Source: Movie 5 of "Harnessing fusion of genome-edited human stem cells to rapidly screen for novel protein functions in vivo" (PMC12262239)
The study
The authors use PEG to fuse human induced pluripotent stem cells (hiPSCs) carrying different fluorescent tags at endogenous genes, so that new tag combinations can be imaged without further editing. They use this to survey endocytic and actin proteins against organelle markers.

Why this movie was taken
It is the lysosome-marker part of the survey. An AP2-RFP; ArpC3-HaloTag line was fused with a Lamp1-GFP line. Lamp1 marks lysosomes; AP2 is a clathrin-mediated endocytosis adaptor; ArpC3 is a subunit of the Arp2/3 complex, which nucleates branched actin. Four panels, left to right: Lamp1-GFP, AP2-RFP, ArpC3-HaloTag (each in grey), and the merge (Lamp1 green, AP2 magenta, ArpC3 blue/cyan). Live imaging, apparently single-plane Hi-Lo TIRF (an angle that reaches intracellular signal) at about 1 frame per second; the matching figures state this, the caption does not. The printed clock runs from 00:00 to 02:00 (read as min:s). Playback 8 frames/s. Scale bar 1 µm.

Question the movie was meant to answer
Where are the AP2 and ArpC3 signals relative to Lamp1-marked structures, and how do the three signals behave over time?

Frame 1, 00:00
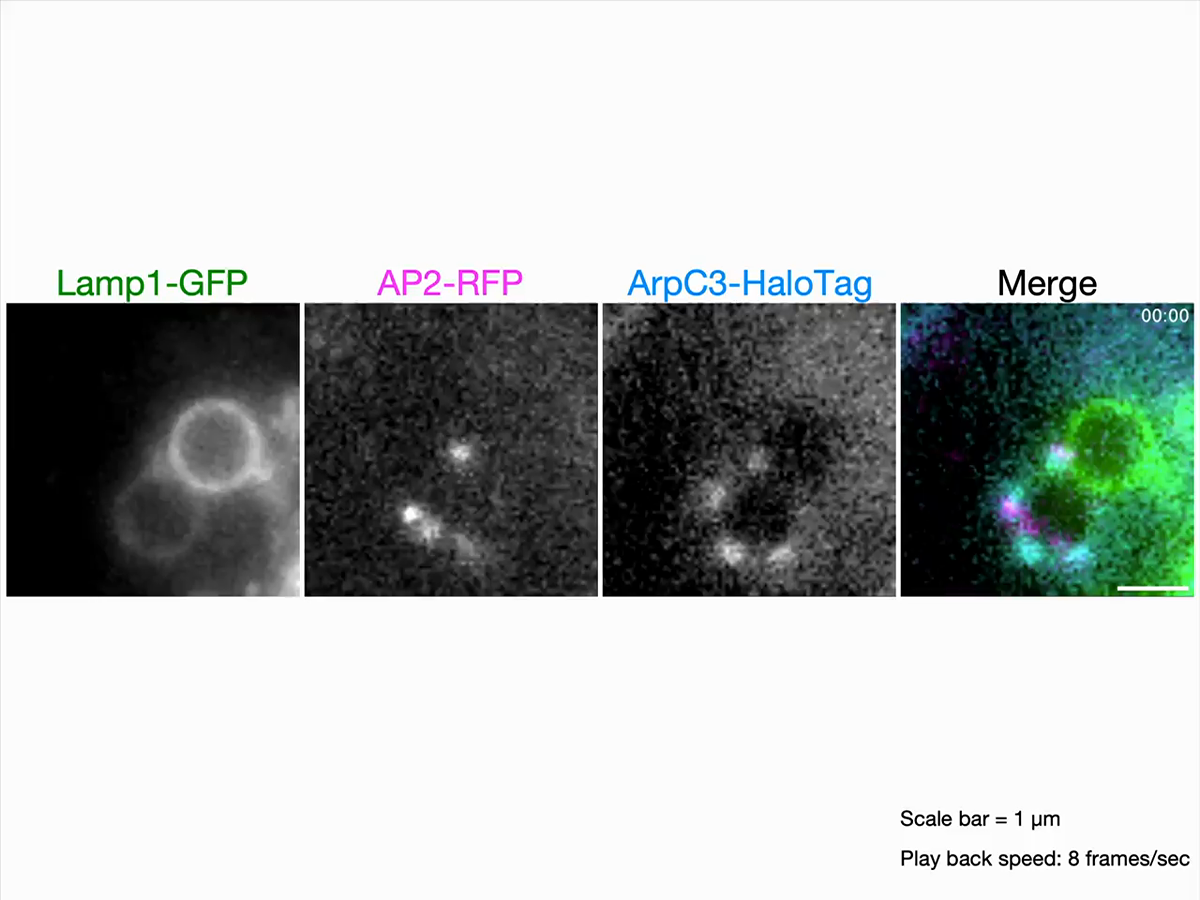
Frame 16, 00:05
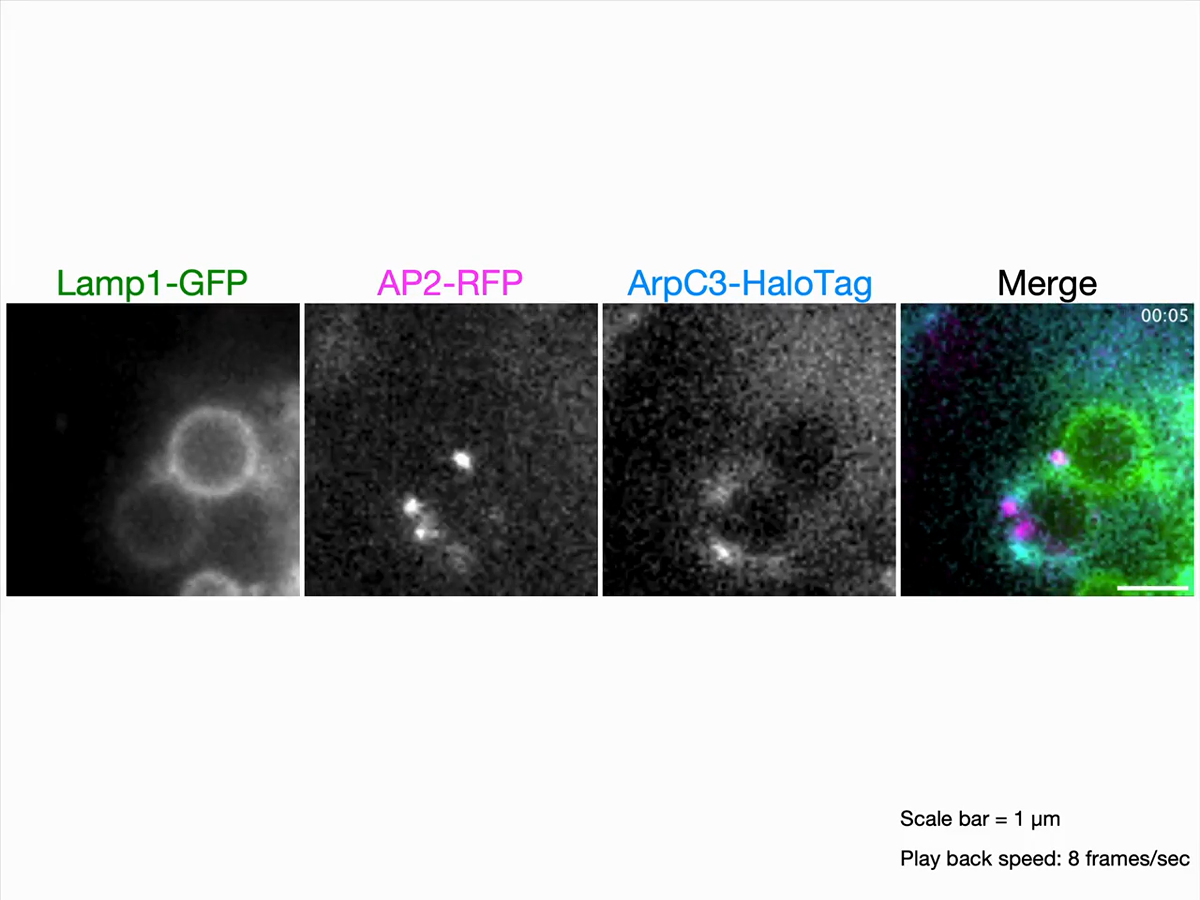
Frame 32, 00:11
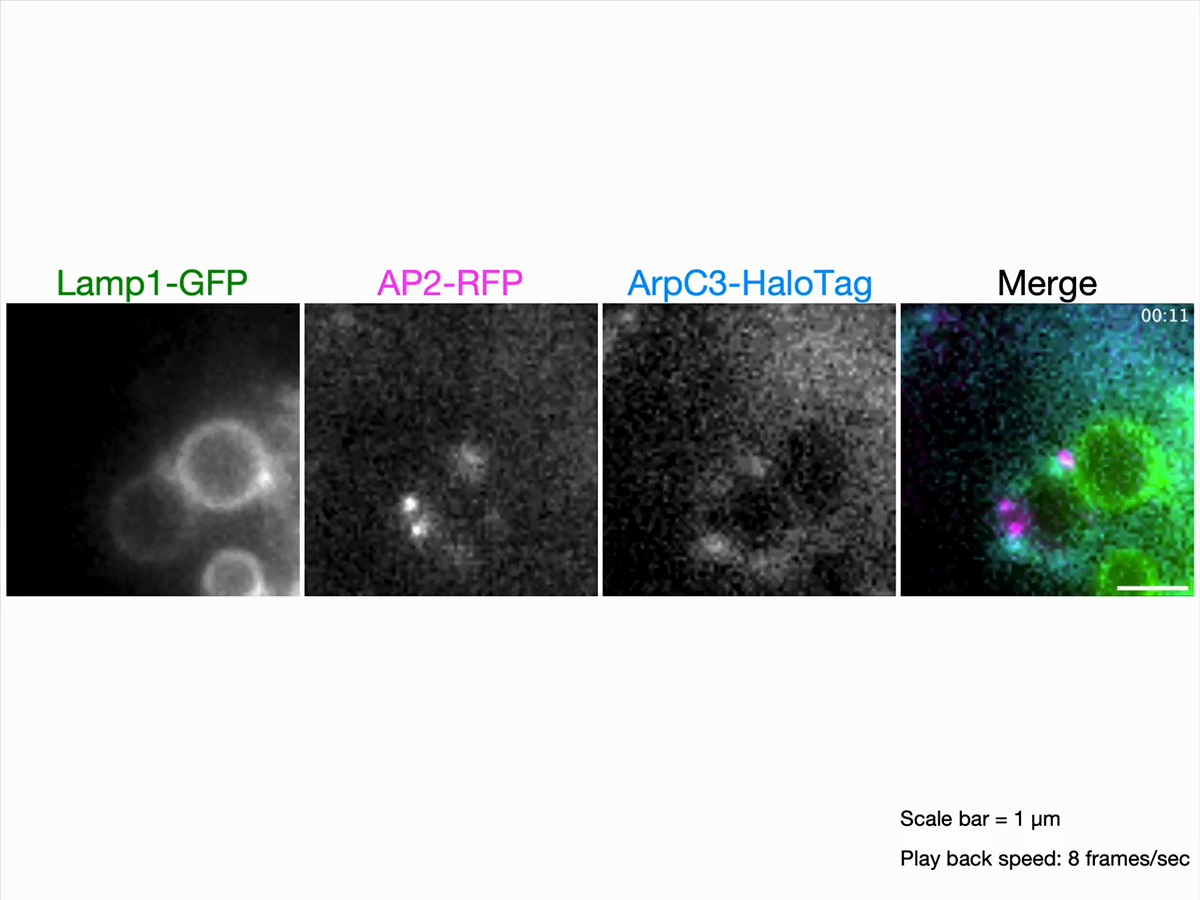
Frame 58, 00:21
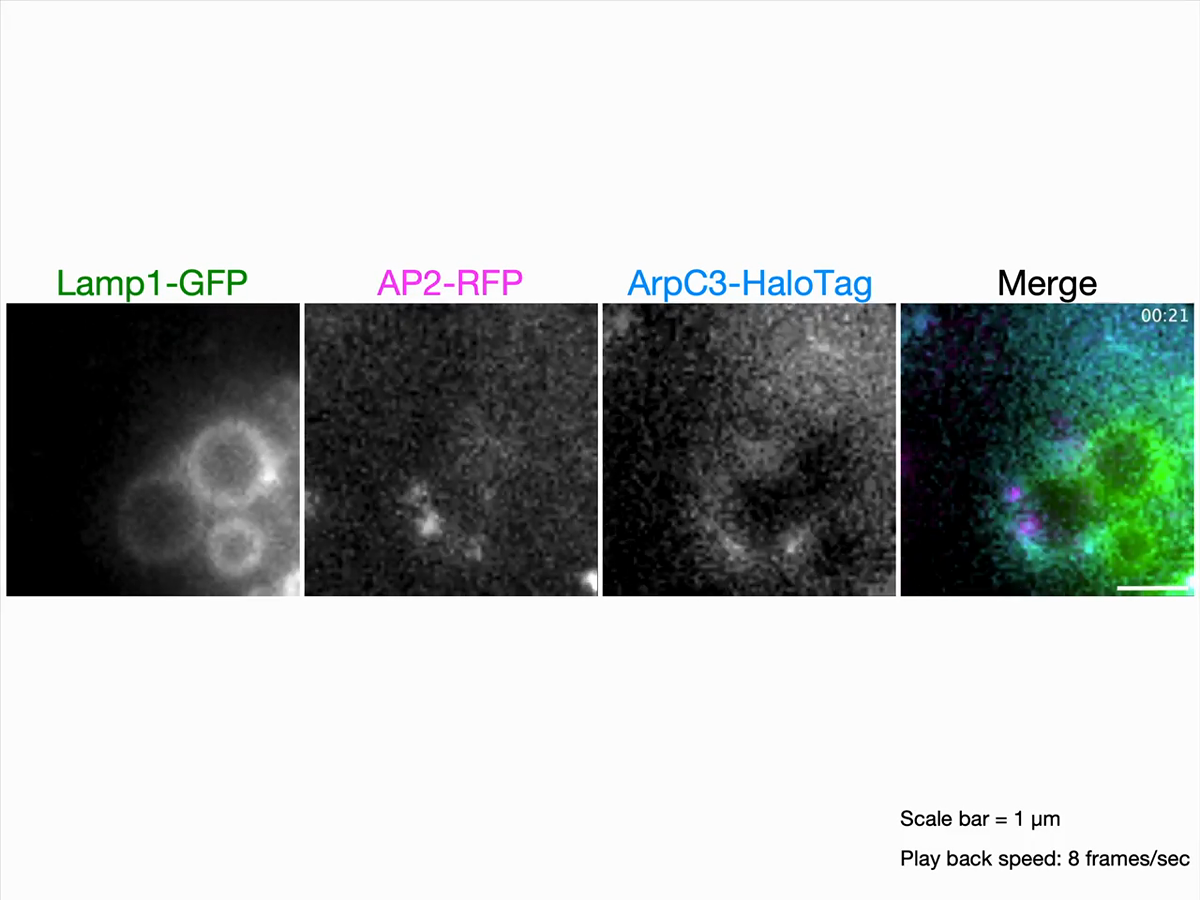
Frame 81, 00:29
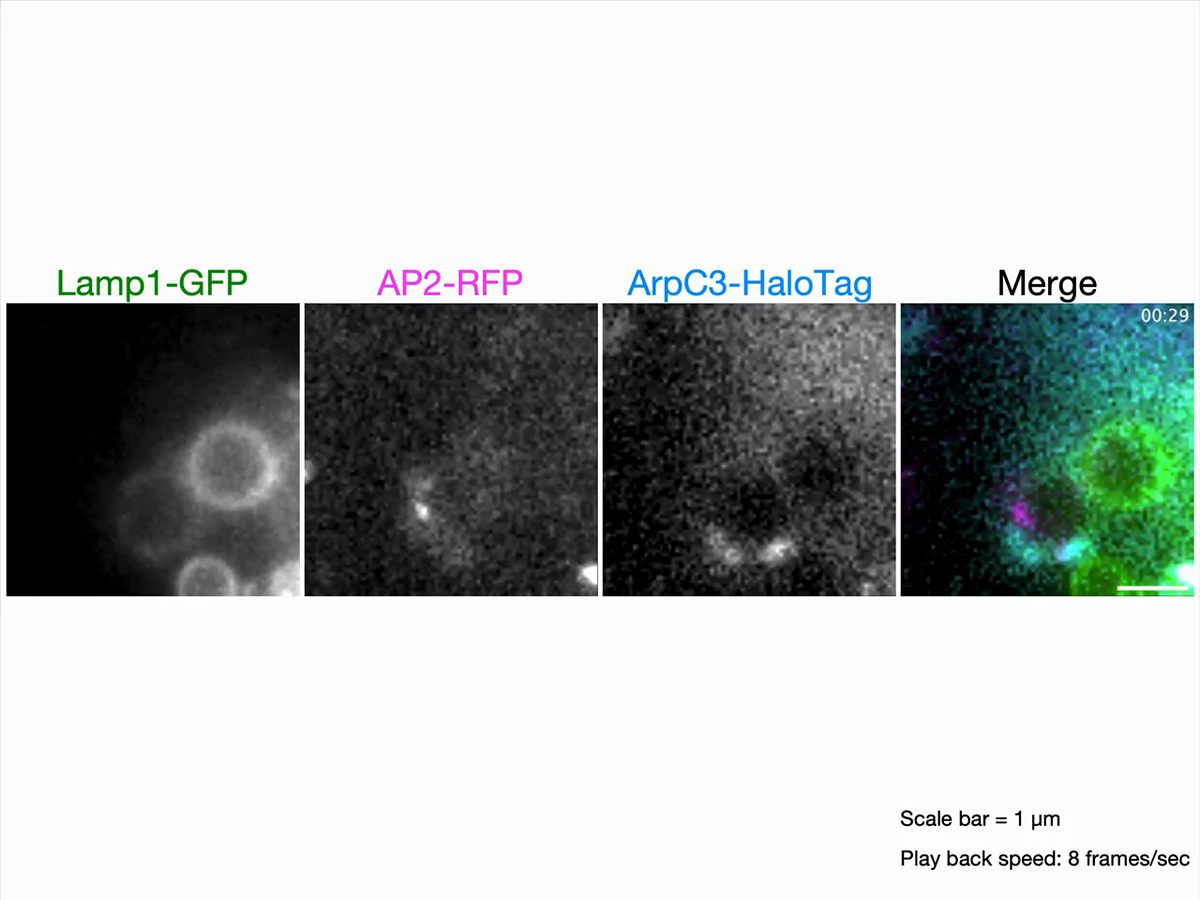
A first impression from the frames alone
AP2 and branched actin select the Lamp1-poor compartment among three touching organelles. Seen: nearly all AP2 puncta and ArpC3 patches border the faint compartment. The two Lamp1-rich rings have almost none apart from their side of the junction. The faint compartment excludes diffuse ArpC3 about as sharply as the bright lysosome, so its weak Lamp1 is unlikely to be only defocus. Inference: it is a different or younger organelle, such as a maturing endolysosome or macropinosome. AP2 and Arp2/3 would then mark a transitional stage, not lysosomes in general. An organelle supplied mainly by the parent without Lamp1-GFP, still acquiring tagged Lamp1 after fusion, could also look Lamp1-poor.

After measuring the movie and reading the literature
Endocytic proteins gather on one faint lysosome-marked vesicle
In one fused human stem cell, patches of a branched-actin builder and most nearby spots of an endocytic adaptor stay on the one of three touching vesicles with the least lysosome marker, but with one vesicle in one cell nothing shows that the low marker level is the reason.

The test this claim needs, Lamp1 level against AP2 and ArpC3 over many vesicles, cannot be run: the paper has one Lamp1 movie, with one faint vesicle in one cell. What follows describes that vesicle.

Three round organelles touch. The faint one carries about a third of the Lamp1 ring contrast of its large neighbour and stays the faintest for two minutes. I reduced the movie to 115 time points, tracked both large vesicles and counted spots.

Beside these vesicles the preference is clear. Of 163 ArpC3 detections, 148 were on the faint vesicle alone and none on the bright one alone; a looser rule gives the bright one four, all at the junction. ArpC3 was on the faint vesicle at 90 of 115 time points and AP2 at all 115. AP2 gave 191 detections on the faint vesicle alone and 32 on the bright alone; spots nearest the bright vesicle sat on its junction-facing side, within 0.3 µm of the faint one, so the cleft spots have no certain owner. Planted spots on the bright vesicle's free side were all recovered, and ring sharpness argues against defocus.

Several results go against the wider claim. The movie's brightest AP2 spot lies in a corner on strong Lamp1 signal. Most AP2 on the faint vesicle, 168 of 200 spots, faces the cell edge, so position and Lamp1 level are inseparable. The detections come from a few long-lived puncta, and one of three organelles is the faintest by chance one time in three. Co-movement of AP2 with the vesicle is strong in one axis, moderate in the other, and biased by my search. The small ring was tracked poorly.

A late endosome or young endolysosome fits best, as inference. One Rab5 ring of similar size carries AP2 and ArpC3 at 3.4 and 2.4 times the area expectation, and an Arp2/3 activator favours sorting endosomes. Yet branched actin also forms on Lamp1-positive autolysosomes.

The paper prints what looks like this cell: ArpC3 arrowheads on the faint vesicle in Figure 3C, an AP2 arrowhead at the bright one's cleft side in Figure 4C. Its text reports co-localisation only. Fixed panels are mixed: ArpC3 on one dim ring but not others, AP2 beside dim and bright rings.

Verdict: seen, a stable local preference in 1 of 1 vesicle. Untested, whether Lamp1 level, maturity or position causes it. New beyond the paper: only that contrast.

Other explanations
1. Position, not Lamp1 or maturity, about 28%. FOR: the faint vesicle is nearest the Lamp1-dark edge and 168 of 200 of its AP2 spots face that edge; dim fixed rings with AP2 lie in an AP2-dense region. AGAINST: almost no ArpC3 elsewhere along the edge; patches also on the inner side.
2. Chance in one cell; AP2 and ArpC3 meet lysosomes regardless of Lamp1, about 22%. FOR: n = 1; corner AP2; mixed fixed examples. AGAINST: persistence for 2 minutes shows stability, not Lamp1 dependence, so it does not exclude this.
3. Unequal Lamp1-GFP after fusion, about 7%. FOR: one parent lacked the tag. AGAINST: imaging about two days after PEG leaves time for exchange (inference); does not explain AP2 and actin preference.
4. Defocus or uneven illumination, about 3%. AGAINST: similar sharpness and ArpC3 exclusion; planted spots recovered.

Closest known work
Nearest: PMC12262239 (source, opened). Same cell, same AP2 and ArpC3 association with Lamp1 structures, long-lived sites included. Left as new: only the contrast between one Lamp1-poor vesicle and its Lamp1-rich neighbours, n = 1.
PMC3380866 (opened, passages): WASH on endosomal/lysosomal vesicles, markedly enriched in sorting endosomes. Same stage preference for an Arp2/3 activator; no AP2, no touching pair in the passages read.
PMC6697732 (opened, passages): Arp3, cortactin and actin puncta on Lamp1-positive autolysosomes after starvation, modelled beside clathrin buds. Same actin-plus-coat idea; starved cells, and it cuts against a Lamp1-poor-only rule.
PMC6028553, PMC3200357: search listings only, leads.

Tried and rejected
Defocus: rejected on ring width and ArpC3 exclusion.
Masking on the bright ring: rejected, all planted spots found.
Repeated frames: 359 reduced to 115 time points.
Small-ring tracking: first attempt failed; second still imperfect.
Edge-of-cell effect: not rejected.
Two dextran movies and the Tom20 movie: stills only, no Lamp1, not measured.
Failed script calls: 1 and 8.

